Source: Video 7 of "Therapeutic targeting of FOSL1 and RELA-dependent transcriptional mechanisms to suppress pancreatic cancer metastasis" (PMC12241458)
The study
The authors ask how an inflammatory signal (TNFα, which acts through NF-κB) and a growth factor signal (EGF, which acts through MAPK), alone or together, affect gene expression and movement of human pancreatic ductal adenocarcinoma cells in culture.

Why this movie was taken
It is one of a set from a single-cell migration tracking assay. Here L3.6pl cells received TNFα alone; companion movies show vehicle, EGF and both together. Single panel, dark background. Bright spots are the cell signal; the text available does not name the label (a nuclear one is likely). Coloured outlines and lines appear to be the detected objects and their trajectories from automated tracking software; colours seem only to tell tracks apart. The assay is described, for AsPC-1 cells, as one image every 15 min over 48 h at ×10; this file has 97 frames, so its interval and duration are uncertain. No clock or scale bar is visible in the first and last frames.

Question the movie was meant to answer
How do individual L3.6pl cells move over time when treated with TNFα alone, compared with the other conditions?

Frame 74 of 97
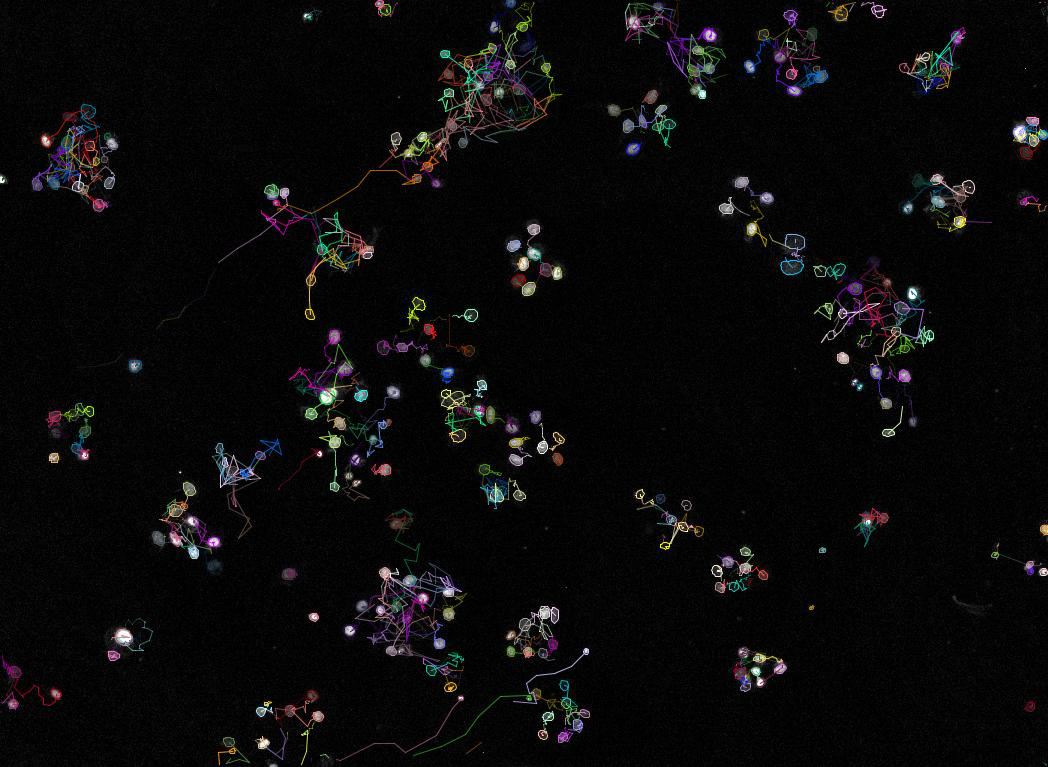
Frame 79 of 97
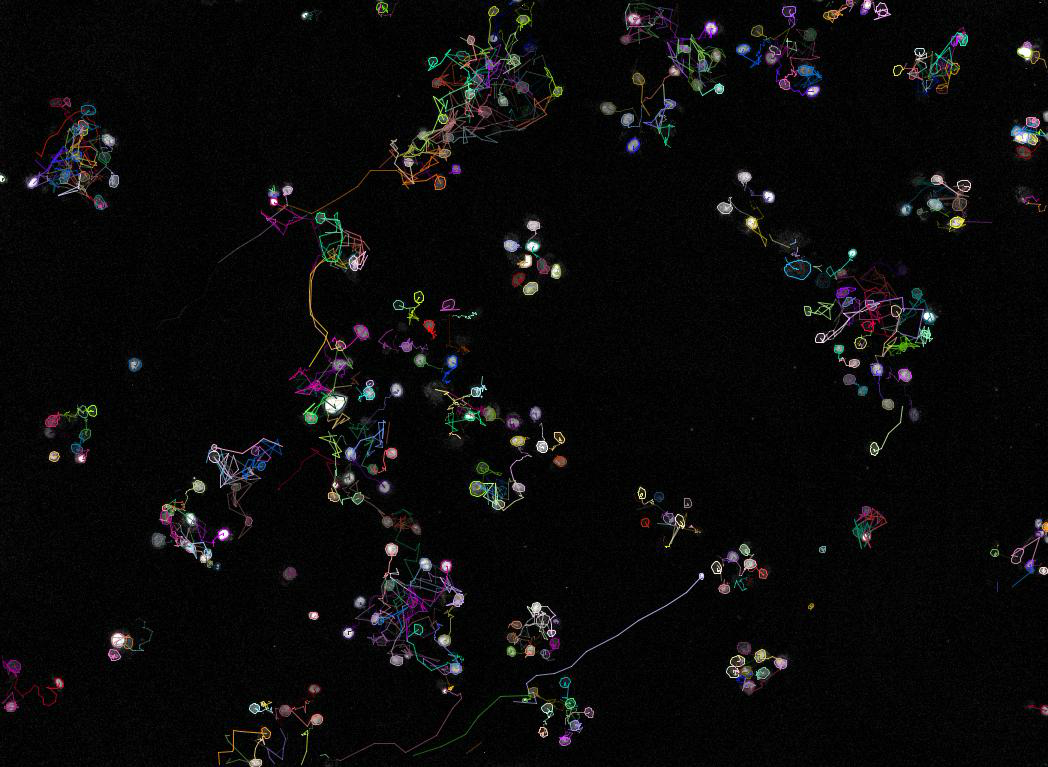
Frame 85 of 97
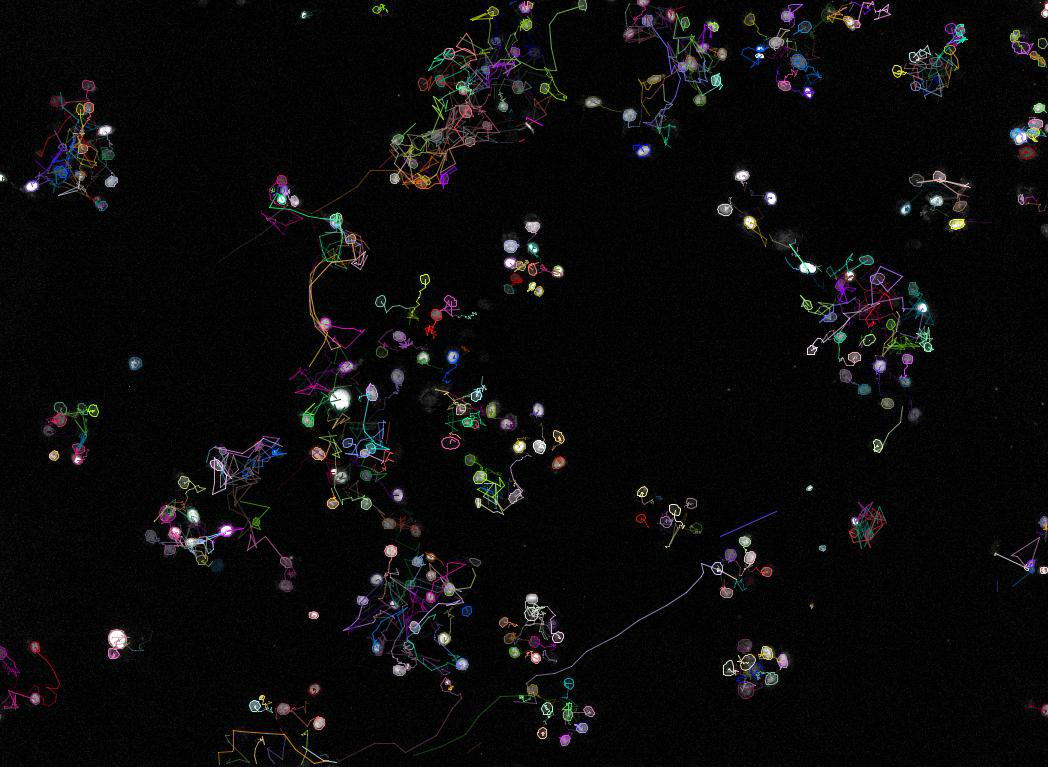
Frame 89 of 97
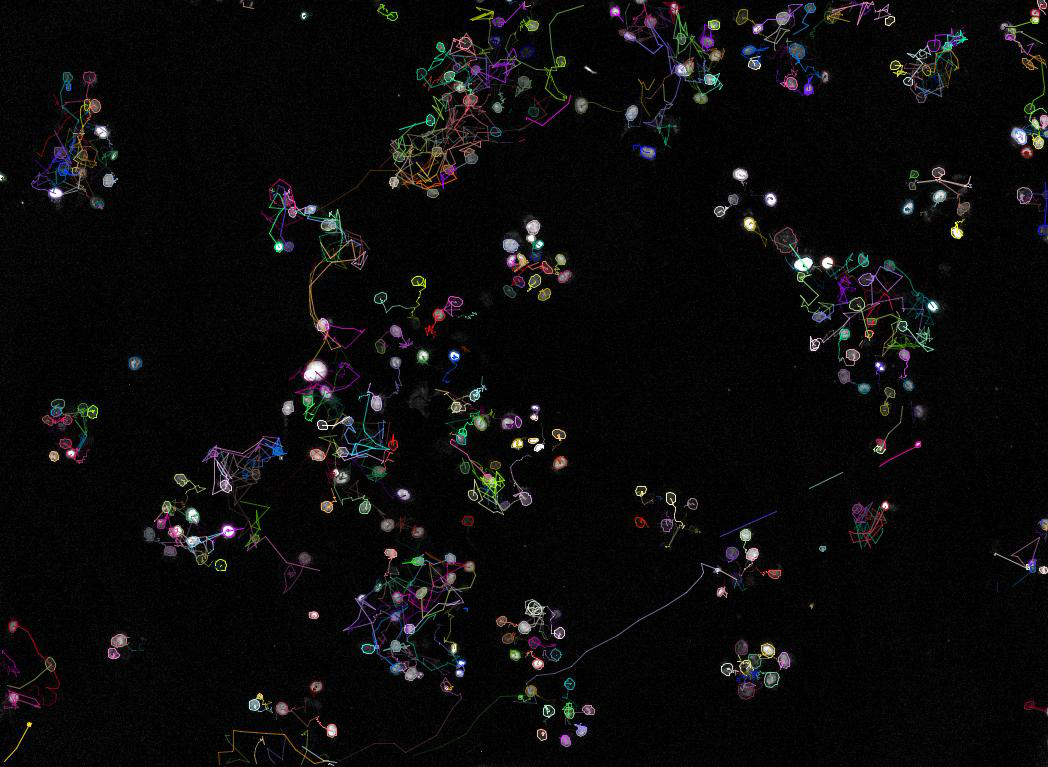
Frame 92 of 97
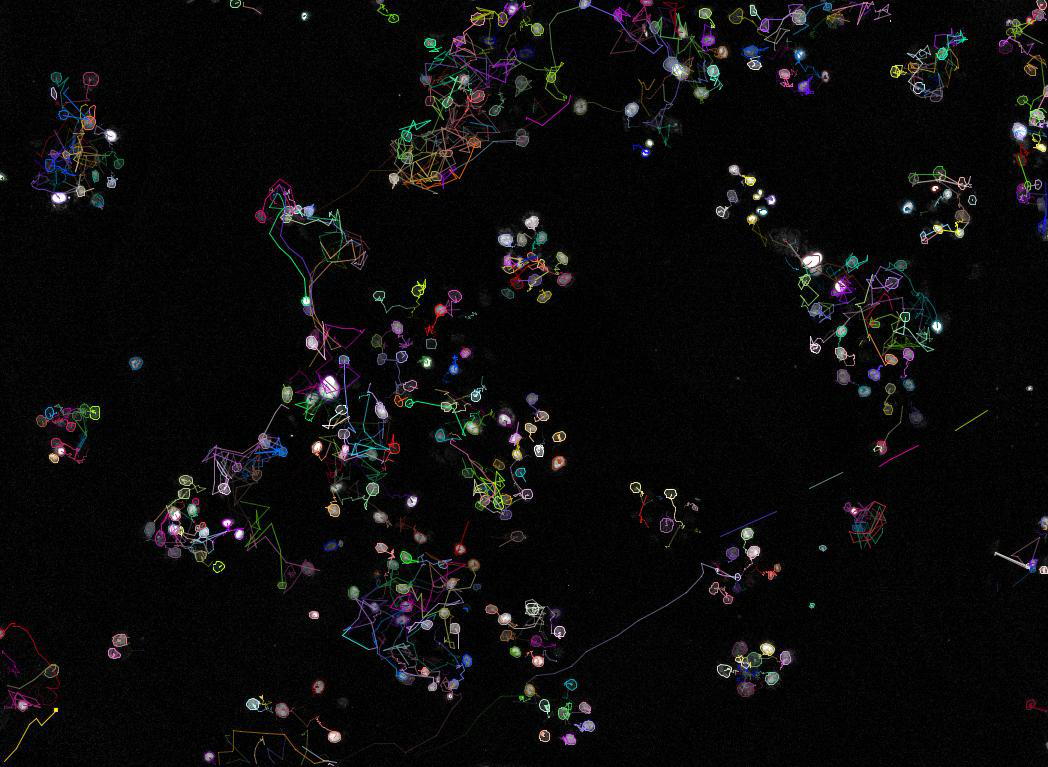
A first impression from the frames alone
Cells from different excursions use one curved corridor in both directions, with a fast return. Seen: two cells cross on nearly the same curve (frames 70-79), one travels back along it in about three frames (80-83), and a second pair joins it (87-92) and then separates near its far end. Inference: uniform flow cannot carry cells both ways, so a persistent local guide is likely. Candidates are a deposited matrix trail, a long thin cell process or retraction fibre, or a substrate groove. The fast return could be recoil of a stretched tether, which would make part of the apparent migration elastic rather than crawling. In other systems cells do follow matrix or footprint trails, but the nuclear-like label cannot show one here.

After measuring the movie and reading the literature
Cancer cells reuse one curved path, both ways
In one gap between two clumps of pancreatic cancer cells given an inflammatory signal, three cells made four crossings along nearly the same bent path, one of them apparently going out and back, as if following a trail or strand that the nuclear stain cannot show.

What is not tested comes first: with only a nuclear label, nothing here shows what guides the cells, and no control isolates TNFα.

Two small L3.6pl colonies face each other across an empty gap. At this one site I count four full crossings by three nuclei: A down (70-77), B down (72-79), B apparently back up (79-83), and a dim nucleus that starts elsewhere and joins the same curve (88-95). Its bright companion follows the curve part way, then leaves. Earlier, at 62-66, another nucleus ran down the upper part and turned back. Each position holds grey nuclear signal, and the field does not drift.

Halfway across, the four crossings lie within 1.7 px; their mean separation is 1.4-2.7 px although the path bows about 15 px from its chord. Simulated crossers using this movie's own steps and turns match the first path that closely in 0.2-3.5% of cases, depending on the passage and the null. Chance is therefore a poor account, but the site was picked after the fact, A and B are a train, and B counts twice, so these figures cannot be multiplied.

The 'fast return' is weaker than claimed: 25.6 px per frame against 16-17 outward and 20 for the pair, with single outward steps of 27-28. It speeds up over four steps. A stretched tether should recoil briefly and slow down, so I reject recoil and read it as crawling.

A deposited trail, a live strand and an invisible scratch all remain possible. One EGF line is used out and back twice, perhaps by one cell. Across the field, overlap of gap tracks is raised in TNFα (1.52, CI 1.13-1.96), borderline in EGF and not significant in TNFα+EGF; vehicle has too few crossings. Two-way use is not enriched field-wide, and mislinks enter this statistic.

The paper draws these tracks in Fig. S2E without comment and otherwise measures speed. It shows LAMC2 raised by TNFα, only a hint of a laminin trail. The nearest work is footprint memory in MDCK cells; cancer cells also follow fibroblast tracks. What is left is a candidate case in pancreatic cancer cells between colonies. The brightfield images named in Methods could help tell strand from trail.

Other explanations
1. Leader-follower contact plus geometry of two near colonies, about 18%. For: A and B are a train 2-3 frames apart. Against: bowed route; purple comes from elsewhere about 15 frames later yet matches within about 2 px; chance rates above.
2. Substrate scratch or groove, about 12%. For: fixed place, both directions. Against: no fluorescent feature on the route in the frame 1-66 mean; a similar line in the EGF movie. A scratch could be invisible here, so not excluded.
3. Elastic recoil of a tether, about 3%. Against: the return takes four sampled steps (about 2 h at 30 min per frame, 1 h at 15) and speeds up, where recoil should be brief and slow down.
4. Identity swap or drawing artefact, about 2% for the shared path itself: grey signal at every position. A swap at the turn (78-79) would change who returned, not that a nucleus came back.
5. Flow or drift, under 1%: opposite directions within 10 frames; zero drift.

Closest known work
Nearest: PMC8257581 (opened in passages). Single MDCK cells on patterned substrates leave long-lived footprints with fibronectin and laminin, reverse at the edge of visited ground and extend it; conditioned substrates alter later cells. Same: back-and-forth on a visited path, short probe before full crossings. Differs: patterned, isolated MDCK cells. Left as new: only a candidate case in PDAC cells between colonies on an unpatterned dish.
PMC10431708 (opened in passages): fibroblast membrane tracks guide cancer cells. Same: cells follow earlier cells' paths. Differs: two cell types, tracks imaged.
Not opened, seen in search results only: PMC2752192 (keratocytes on fibronectin trails), PMC8657402 (laminin-332-rich keratinocyte migration trails), PMC5695906 (hemocyte laminin streaks).

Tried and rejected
Elastic recoil: accelerating, four-step return. Drift or repeated frames: none. Swap during the return: one nucleus in the gap. Fluorescent feature on the route: none; a faint streak at 1-45 crosses elsewhere on a straight line.
Against my reading: TNFα+EGF excess not significant (1.09, CI 0.97-1.24); EGF borderline (1.52, CI 1.02-2.69); vehicle 4 pairs against 1.5 expected, from 3 tiles, too few to call absence; antiparallel share near and far is the same (0.45 and 0.48 in TNFα), so two-way reuse is not enriched across the field. One high-scoring TNFα site was not a corridor. Green lies up to 5-7 px off the others. My tracker misses most of A and purple, so main numbers use hand seeds refined by centroid. First tracking script gave no output.

